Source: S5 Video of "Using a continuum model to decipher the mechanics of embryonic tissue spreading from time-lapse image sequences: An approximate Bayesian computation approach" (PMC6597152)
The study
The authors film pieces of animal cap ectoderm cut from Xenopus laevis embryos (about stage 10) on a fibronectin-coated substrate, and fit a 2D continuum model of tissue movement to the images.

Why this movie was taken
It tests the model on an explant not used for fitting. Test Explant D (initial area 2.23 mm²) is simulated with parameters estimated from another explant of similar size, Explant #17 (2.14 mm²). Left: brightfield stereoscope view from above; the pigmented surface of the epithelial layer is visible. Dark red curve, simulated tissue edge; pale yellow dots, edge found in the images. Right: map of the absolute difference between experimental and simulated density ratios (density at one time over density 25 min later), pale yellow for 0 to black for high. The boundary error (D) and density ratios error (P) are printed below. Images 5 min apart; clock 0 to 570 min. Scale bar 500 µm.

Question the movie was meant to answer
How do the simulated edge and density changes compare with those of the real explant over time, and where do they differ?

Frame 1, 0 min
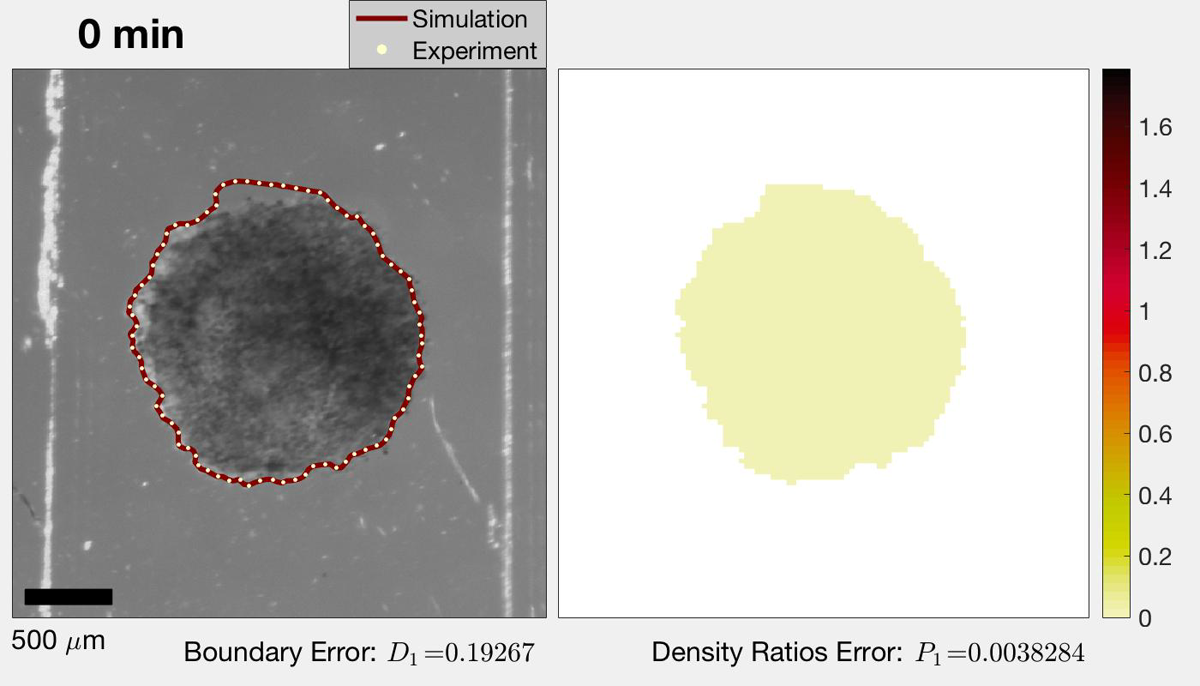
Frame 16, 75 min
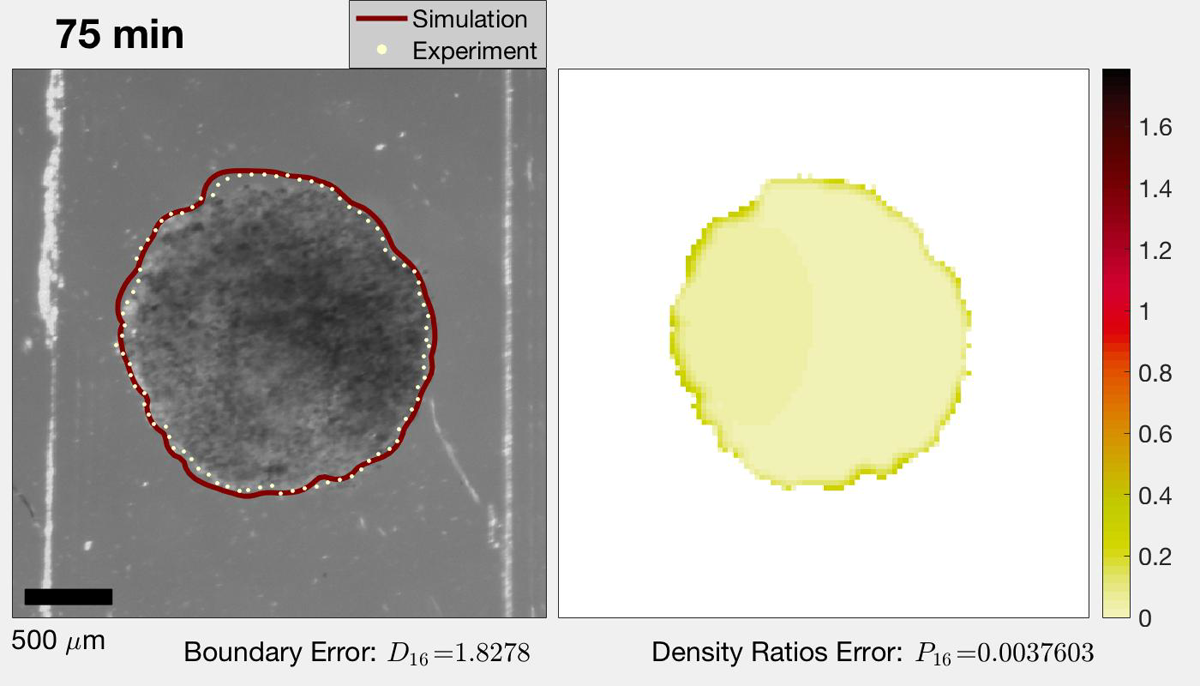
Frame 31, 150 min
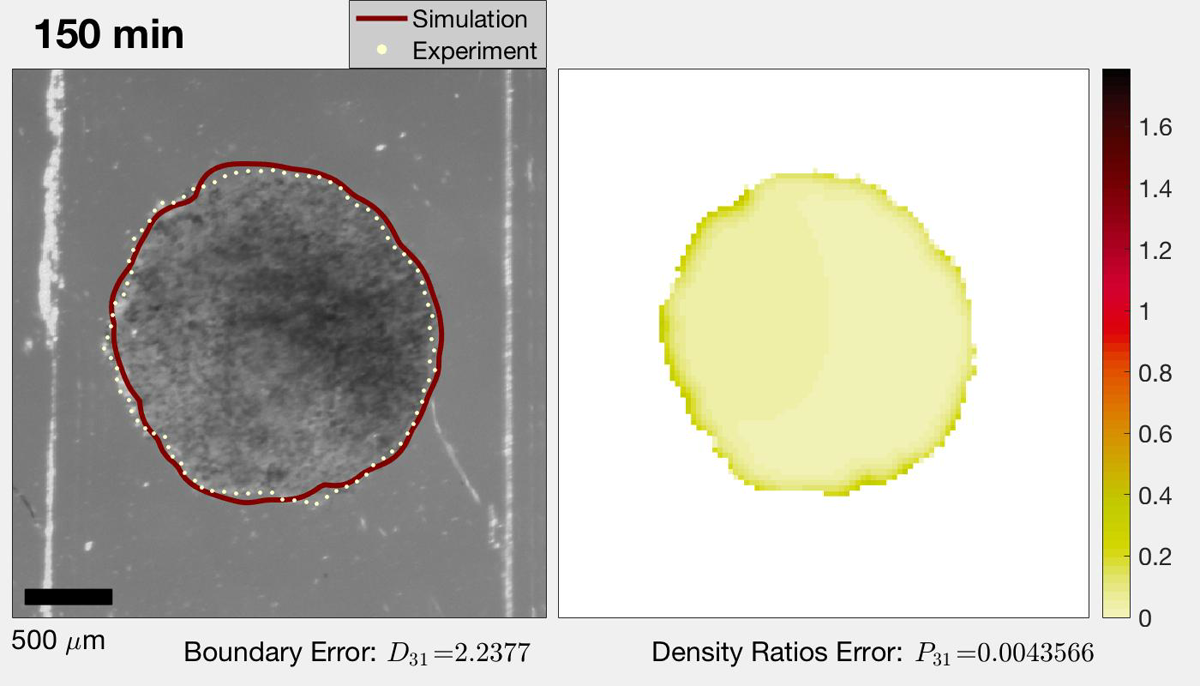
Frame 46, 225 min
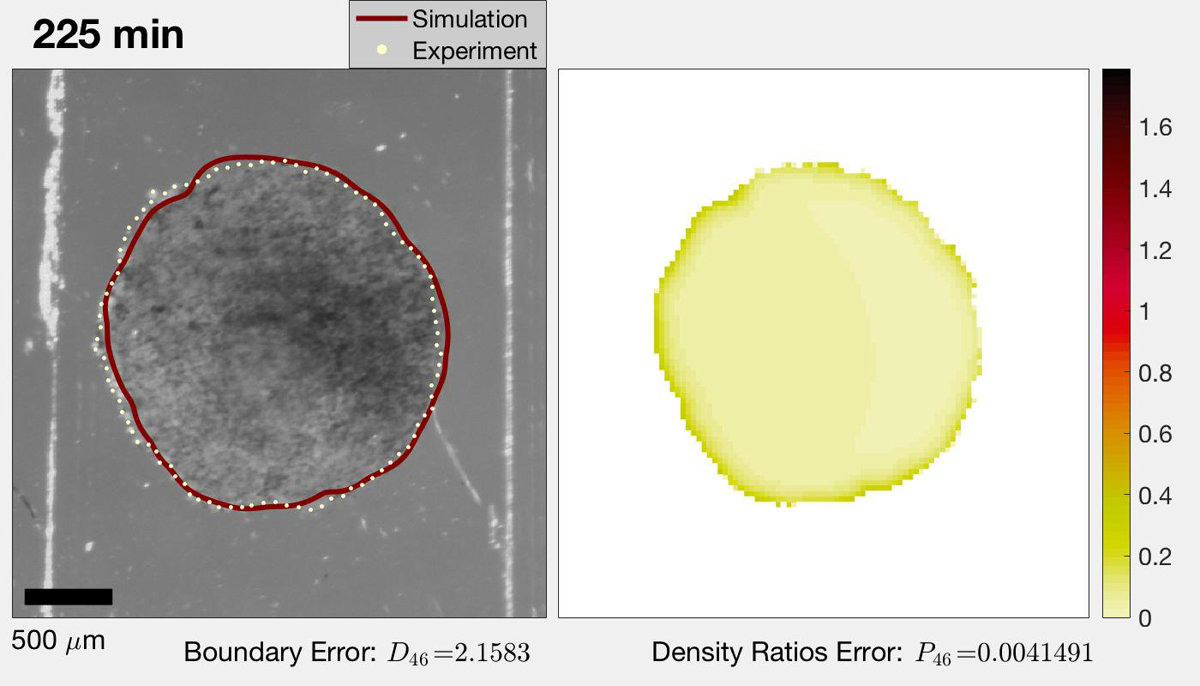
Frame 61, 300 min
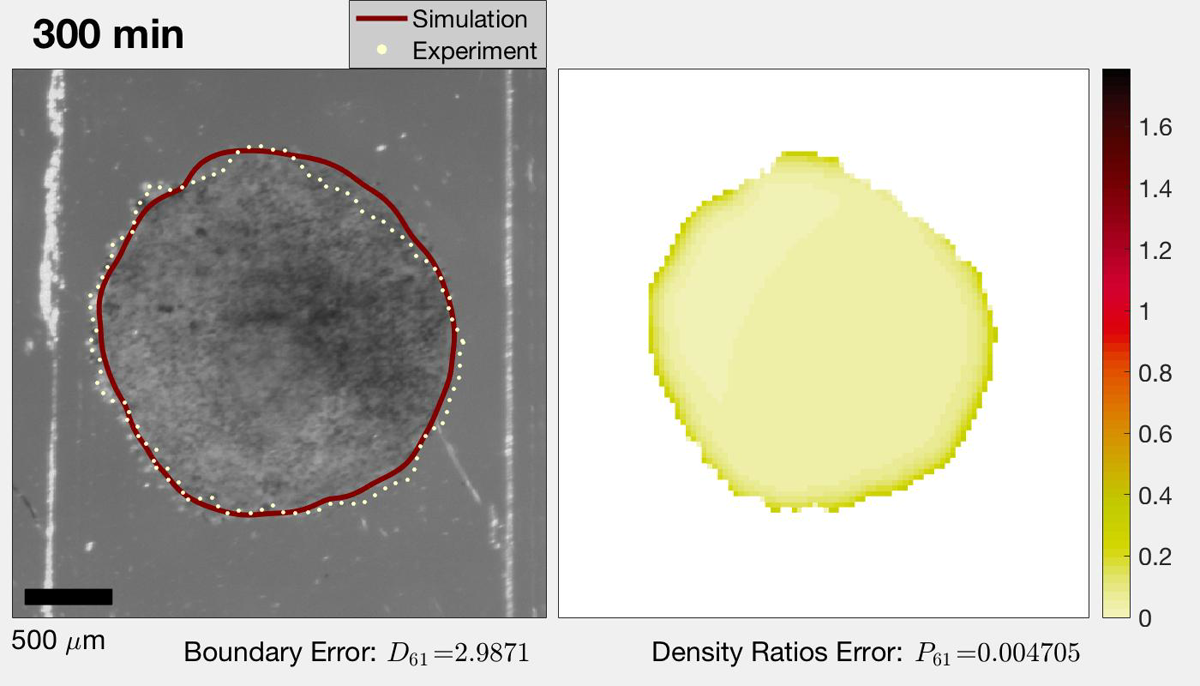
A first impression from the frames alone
Expansion slows and then speeds up, unlike the steady simulation. The earlier notes, based on interior pigment, put stretching near 8-9% of area per hour at first, 6-7% from about 100 to 225 min, and about 10% from 350 min, with similar timing in two companion explants. The simulated span keeps growing at one slow rate, so late misfit grows on all sides. A rise in rate while the sheet thins suggests its mechanical properties change with time, for example stronger traction, renewed intercalation, lower stiffness or lower drag. The timing in several explants hints at a developmental or culture clock. The time course is observation; the mechanism is inference.

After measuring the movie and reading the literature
Frog skin explant slows, then stretches faster
A piece of frog embryo skin on a dish stretches fairly fast at first, slows for about two hours and then stretches faster again; the late quickening of the interior appears in six of six pieces measured, but the earlier slowing is less regular and the outer edge quickens clearly in only three.

What is missing comes first: no temperature record, no staged comparison, no section or traction measurement, and no refit of the model. The cause is therefore untested. The edge also disagrees in half the explants: its late growth rises in 3 of 6, all filmed together, is flat in 2 and falls in 1.

What is seen is a change of pace inside the living sheet. In Test Explant D the pigment pattern stretched by about 9-10% of area per hour in the first 75 minutes, fell to 6.7% near 130-160 minutes and climbed to about 10-11% after 340 minutes. The dish showed at most 0.14% per hour. All five moving tissue patches slowed and then sped up, unevenly across the sheet. The simulation grows almost linearly, so its relative rate only falls.

Across six explants of 0.16 to 2.23 mm², interior stretching is faster at 400-525 than at 125-300 minutes in 6 of 6, weakly in A. The preceding slowdown appears in 5 of 6 by window means, not in C. In moving patches, 26 of 30 speed up late, 22 of 30 slow in the middle and 20 of 30 do both; in #17 the patch average shows no dip. The late rise is thus firmer than the full slow-then-fast shape.

Four explants share lighting steps at 270-305 minutes, so they were filmed together and their timing is weak evidence for a clock. C and #14, without those steps, also stretch faster inside late on. But their edges do not, so strain may be moving from margin to centre. Slowest moments range from 75 to 250 minutes. Early on, their outlines barely grew while the pigment spread, which fits a cut cap flattening; the authors mention an adhering stage.

Active thinning with age is plausible: radial intercalation is required for this tissue to expand (PMC4865533). Temperature is a live rival (PMC4002435). Some of D's late edge misfit is edge detection catching up after about 520 minutes.

The nearest known result is the source paper. Fig 1C already plots changing slopes, summarised as one average, and the Discussion suggests time-varying parameters. Constant force and adhesion, and capped surface addition, make a steady simulated span expected. What remains new is the interior rate over time and its disagreement with the edge. The observation holds in this movie; changing mechanics is one untested reading.

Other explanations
1. Strain moves from margin to centre with little change in overall spreading. For: edge flat or falling in C, #14 and A while interior rises. Against: in D, #17 and B edge and interior both rise. Main cause 0.2; contributor in C and #14 0.6.

2. Room temperature or lighting. For: A, B, D and #17 share brightness steps at frames 54-62 and so one session; all three clear edge speed-ups are in that session; the source names room temperature as a possible influence; gastrulation movement rates vary threefold with temperature (PMC4002435). Against: interior rise also in C and #14, which lack the steps; session-1 minima differ. Temperature not recorded. 0.2.

3. Early transient only, constant rate after. Against: late interior rise in 6 of 6. Sole cause 0.1; component 0.6.

4. Tracking, zoom or drift artefact. Against: background near 0, synthetic test, moving patches. 0.03.

5. Edge-detection error. Contributes to late edge misfit in D (0.8); does not enter the texture rates. Sole cause 0.03.

6. Geometry: constant edge speed would lower the relative rate; the reverse is seen. 0.03.

7. Model design: F/k, k/b and α are fixed, F and b constant by derivation, and surface addition is capped at half the initial mass. This makes a steady simulated span expected; it explains the misfit, not the tissue.

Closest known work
Nearest: the source, PMC6597152 (opened). Same films; changing area slopes plotted in Fig 1C and time-varying parameters suggested. Left as new: the interior strain-rate time course, its late rise in 6 of 6 explants, and its mismatch with the edge in some of them.

PMC4865533 (passages read): radial intercalation is required for Xenopus ectoderm expansion; a possible mechanism, no rate time course for plated explants in the passages read.

PMC4002435 (passages read): gastrulation rates vary threefold with temperature while viscoelasticity and peak tension do not; does not measure spreading in the passages read.

PMC8270640 (passages read): animal caps on fibronectin differentiate as epidermis; no sheet strain rates in the passages read.

PMC4893800 and PMC6994656 seen in search results only.

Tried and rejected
The first drift control and patch run used an empty mask; redone in a check. In a check the interior windows follow the simulated curve, not fixed tissue, so moving patches were run in all six movies. They support the late rise (26 of 30) better than the dip (22 of 30). In #17 their mean shows no dip (3.5, 4.2, 8.0), contrary to the window means (3.5, 2.7, 8.2); in C their mean shows a small dip (6.4, 5.6, 13.4) where the window means show none. A's patches are poorly tracked (minimum correlation about 0.6), and two of five do not speed up.

The published difference map is too coarse (about 0.03 per colour) and shows experiment minus simulation: correlation -0.52, weak support only. Correlating rate curves does not isolate a shared environment: cross-session pairs match as well (#17 with C 0.95) as same-session pairs (D with #17 0.80), and A matches none. 'Convergence at 10-14 %/h' is withdrawn.

Cannot be run: refit with time-varying parameters, staggered-age explants, temperature log, sections, traction. Searches cover open papers only.

